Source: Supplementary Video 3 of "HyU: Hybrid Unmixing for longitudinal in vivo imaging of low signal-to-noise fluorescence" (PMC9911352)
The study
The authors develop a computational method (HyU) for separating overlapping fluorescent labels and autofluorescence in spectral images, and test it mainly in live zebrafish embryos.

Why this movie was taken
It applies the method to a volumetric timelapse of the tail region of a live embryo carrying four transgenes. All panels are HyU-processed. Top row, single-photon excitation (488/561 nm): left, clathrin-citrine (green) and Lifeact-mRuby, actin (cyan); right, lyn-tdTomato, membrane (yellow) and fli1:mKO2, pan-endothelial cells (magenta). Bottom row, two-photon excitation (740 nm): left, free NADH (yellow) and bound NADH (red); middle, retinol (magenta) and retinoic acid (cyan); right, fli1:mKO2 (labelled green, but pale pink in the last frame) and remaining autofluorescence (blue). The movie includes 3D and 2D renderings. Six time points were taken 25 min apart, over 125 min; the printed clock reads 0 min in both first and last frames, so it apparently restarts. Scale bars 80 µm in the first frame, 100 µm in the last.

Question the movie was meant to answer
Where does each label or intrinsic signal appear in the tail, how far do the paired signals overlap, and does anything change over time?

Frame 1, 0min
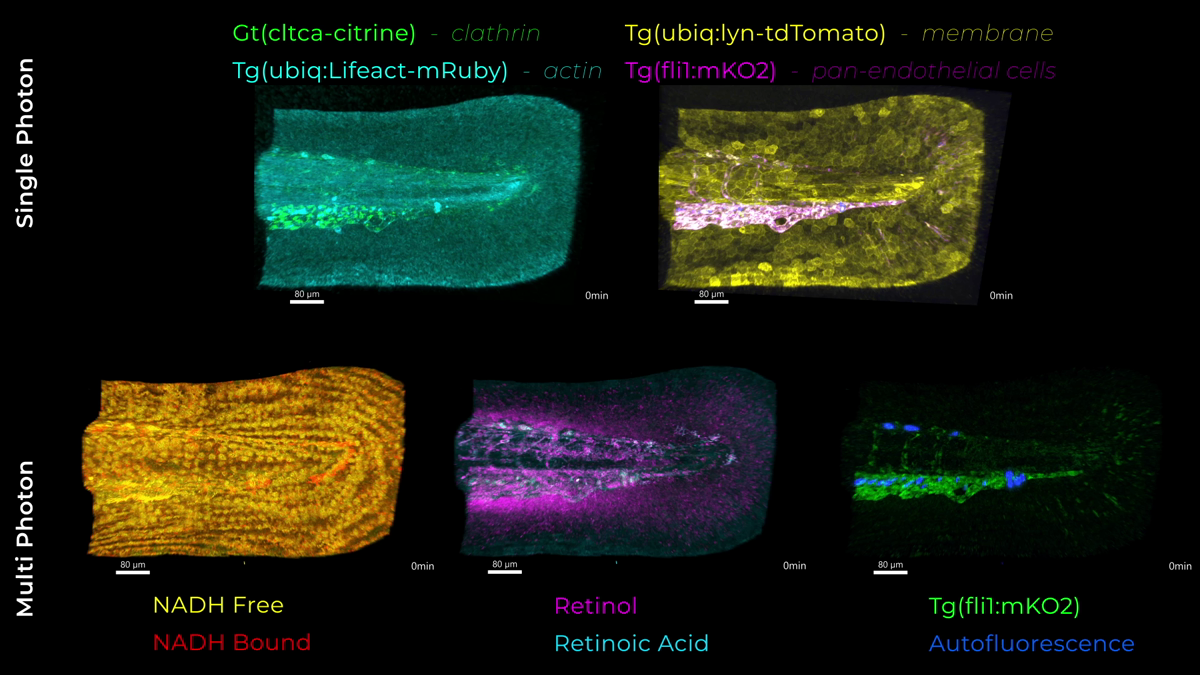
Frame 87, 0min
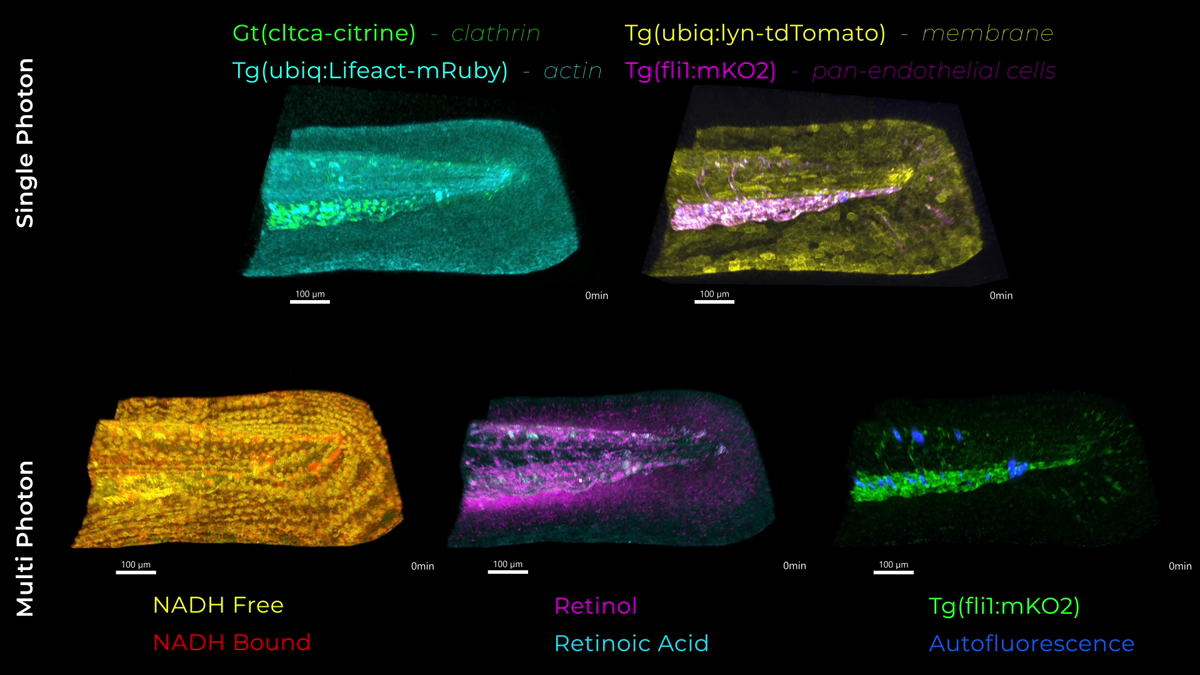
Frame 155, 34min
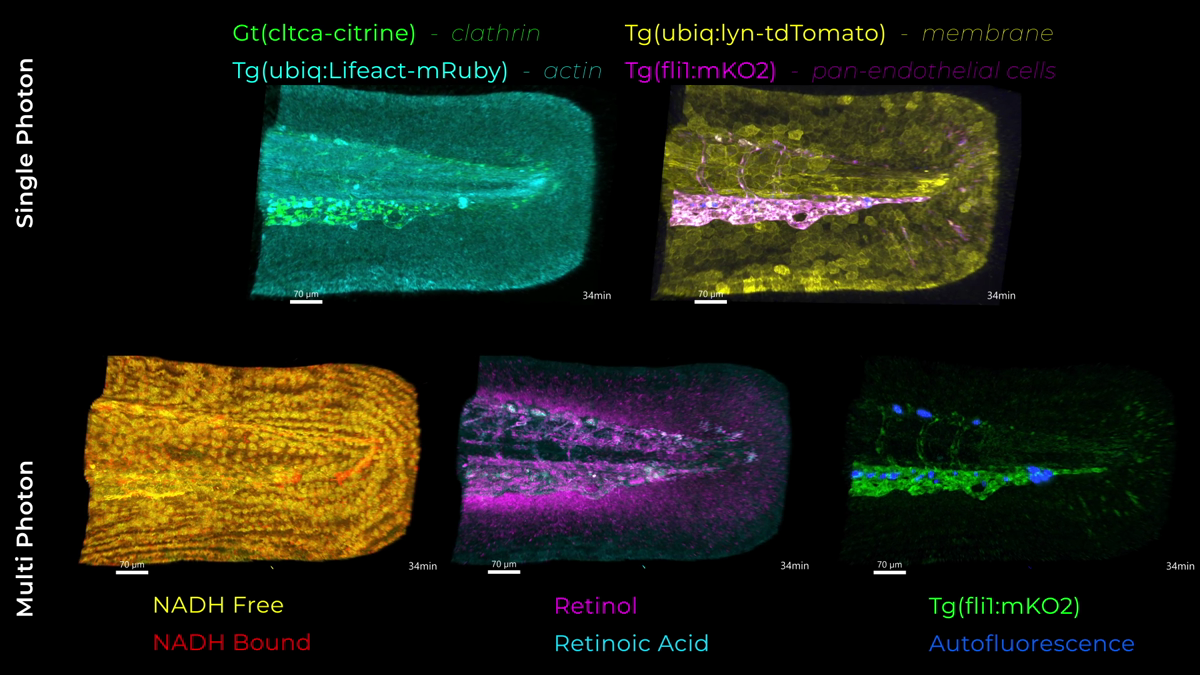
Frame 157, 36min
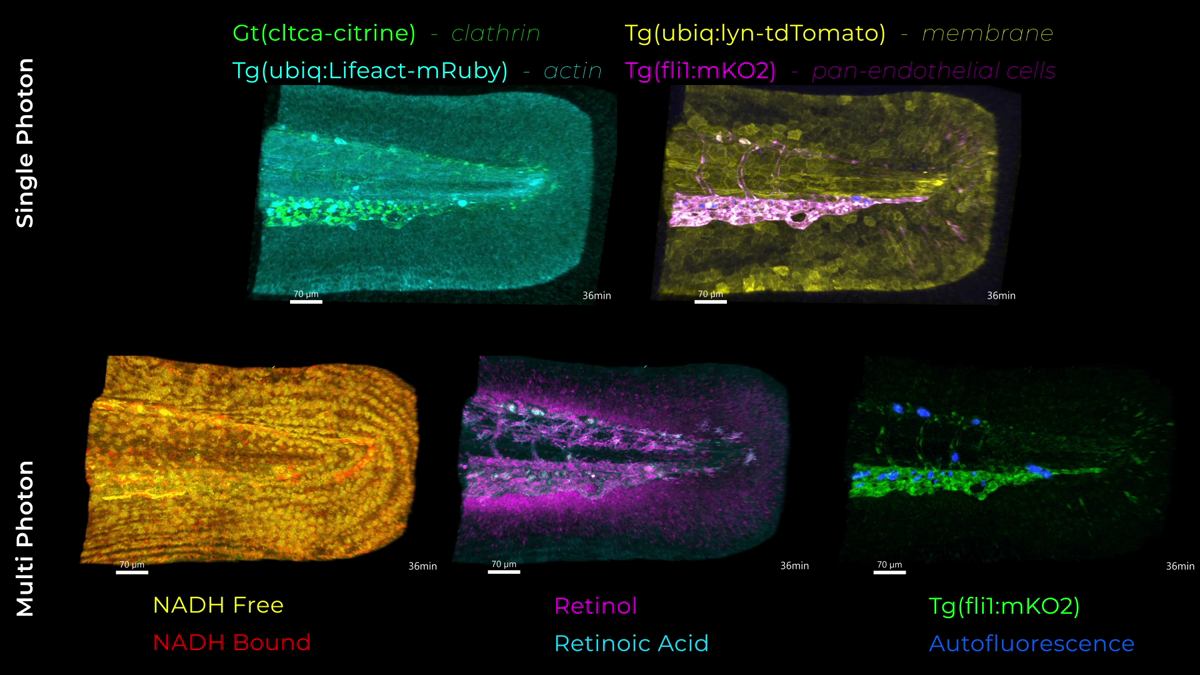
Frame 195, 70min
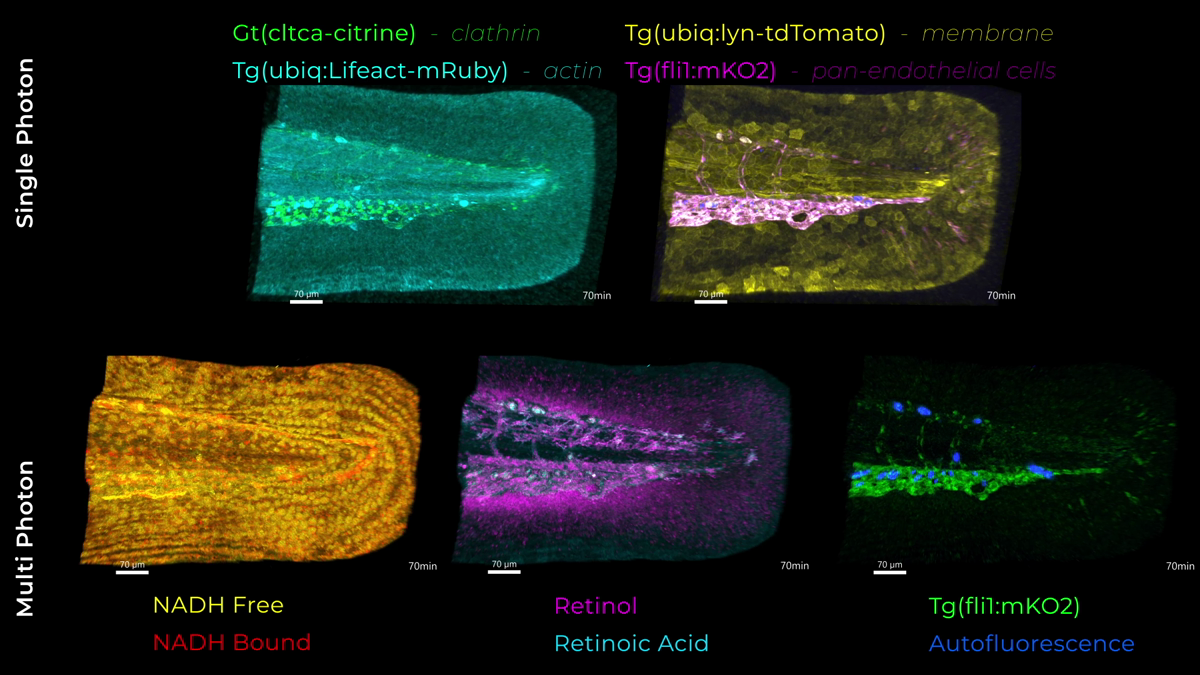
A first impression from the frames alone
Displayed NADH moves from free toward bound at every step between acquired volumes. Frames: the balance shifts the same way at all four volume changes (frames 155-157, 197-199, 237-239, 279-281) and stays level while each volume is held. From the first to the fifth volume, displayed free NADH falls about 11% and bound NADH rises by more than a quarter, in trunk and fin together. Established: more oxidative metabolism and peroxide stress can each lower the free-to-bound ratio. Inference: this could be a real tissue-wide response to mounting, temperature or repeated two-photon exposure. Spectral unmixing that drifts as tdTomato bleaches would look similar. A one-directional change in an embryo with stable anatomy deserves a control.

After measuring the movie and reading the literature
Tail NADH colour drifts, but cause is unproven
In one live fish embryo's tail, the colour meant to show protein-bound NADH grows at every new scan, but a colour shift of about one nanometre would be enough to cause this, so no change in metabolism can be read from it.

What cannot be tested comes first: the video holds no raw spectra, no lifetimes, no unlabelled fish and no unexposed fish. The cause of the change is therefore open.

The change itself is there. In one fish, the red share of the NADH panel jumps at all four volume changes and is level between them. Over five volumes displayed free NADH falls 11% and bound rises 30%. The bound-to-free ratio is higher in 105 of 106 tissue blocks by the end, although each single step raises only about 85% of them, and parts of both fins go the other way at the first step.

The single-slice section checks this only in part. Bound rises in 40 of 41 fin blocks, but free falls in just 23 of 41 and its mean does not fall. The rise is in skin; bound-rich structures stay constant (116, 117, 116), although in the projection the tail line rises too until the last volume. A later change of slice, apparently within one volume, moves bound back by 6%.

Can it be read as metabolism? Not from this movie. For this dataset the reference spectra were picked from the sample's own phasor plot. By my reading the two NADH spectra are nearly identical. With them, a shift of one nanometre in the free emission is enough to lower free by 11% and nearly double bound, as is about 5% of an unlisted emitter between 450 and 510 nm. The figure also draws free bluer than bound, while Fig. 5g and Supplementary Fig. 12 draw the reverse, so even the direction is uncertain. Published Fig. 6 looks reddest at 0 min, opposite to the movie's first step.

Several results limit my own reading. The bound rise does not follow tdTomato or retinol loss in space, and simulated fading or bleaching with correct references does not produce it. I cannot name the emitter or drift responsible.

A true light response remains possible, at about one in four. UVA raises bound NAD(P)H in reconstructed skin within two hours, and stronger 740 nm light does so in HeLa cells. It would be a known kind of response. The source shows the panels but I found no measurement of the trend.

Verdict: display change confirmed in one fish; NADH meaning undecided; a tiny spectral drift magnified by unmixing is likeliest. First and last raw spectra, plus a fish scanned only at the end, would settle it.

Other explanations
Test needed for each is given; none could be run on rendered video.
1) Real shift toward bound NADH (light, mounting or temperature stress), about 25%. For: 105 of 106 blocks; 740 nm power raises bound fraction in HeLa cells (PMC9279287); UVA1 does so in reconstructed-skin keratinocytes (PMC8589997). Against: free does not fall in the slice; slice bound-rich structures stay flat; labels not chemically anchored. Needs lifetime and unexposed fish.
2) tdTomato bleaching alone, up to 10%, counted inside the 60%. For: display falls 30% over the same volumes; at the coarsest smoothing bound rise correlates 0.37 with initial tdTomato. Against: no link at finer scale (r 0.13 to 0.14, inside null); simulation gives no rise; weak at 740 nm here. Needs unlabelled fish.
3) Shot noise from fading, about 5%. For: red is speckled and specks grow. Against: simulated dimming lowers bound; rise persists at equal free level. Needs raw counts.
4) Display scaling per volume, about 10%. For: Fig. 6a, whose skin pattern matches V1, looks redder than 6b, opposite to the movie (by eye). Against: in the slice, free and bound-rich structures stay level. Needs unscaled files.
5) Depth or plane change. Contributes: trunk skin cover varies and a plane change moved slice bound by 6%. Too small and not one-directional enough for the whole effect.

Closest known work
Nearest: PMC8589997 (passages read): UVA1 raises bound NAD(P)H in keratinocytes and fibroblasts of reconstructed human skin at 30 min and 2 h; sham does not. Same tissue type and time scale; differs in UVA, human model, lifetime readout.
PMC9279287 (passages read): higher 740 nm power raises bound and lowers free NAD(P)H in HeLa cells, with mitochondrial damage. Same wavelength and labelled direction; differs in lifetime, cultured cells, power rather than repeated scans.
PMC13769086 (passages read): fluorescent proteins excited at 740 nm contaminate NADH lifetime imaging; same kind of confound, in cultured cells and with green proteins in the passages read.
PMC8871371 (passages read): zebrafish wound-macrophage NAD(P)H lifetime, photon rate monitored; no scan-driven skin trend in those passages.
PMC9911352 (source): panels shown, no quantification found.
Left as new: only the measured drift in this one fish's display; no new biology is shown.

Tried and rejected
Saturation (about 1%, steady). Within-hold drift (none in 3D; slice bound creeps 16.65 to 16.9 within one hold). Pure dimming. Shot noise, simple tdTomato or retinol bleaching (simplified per-pixel NNLS on spectra read by eye, so weak evidence). Local match to tdTomato or retinol change (inside shift null). Tile-seam dose effect: seam dark from V1, relative depth not clearly growing. Speckle repeatability: low for bound (0.01-0.18) but also for free (-0.06 to 0.45), since skin moves, so undecided. My own idea that retinol loss is traded into bound: not supported locally and simulation goes the other way. Other movies as controls: no NADH.

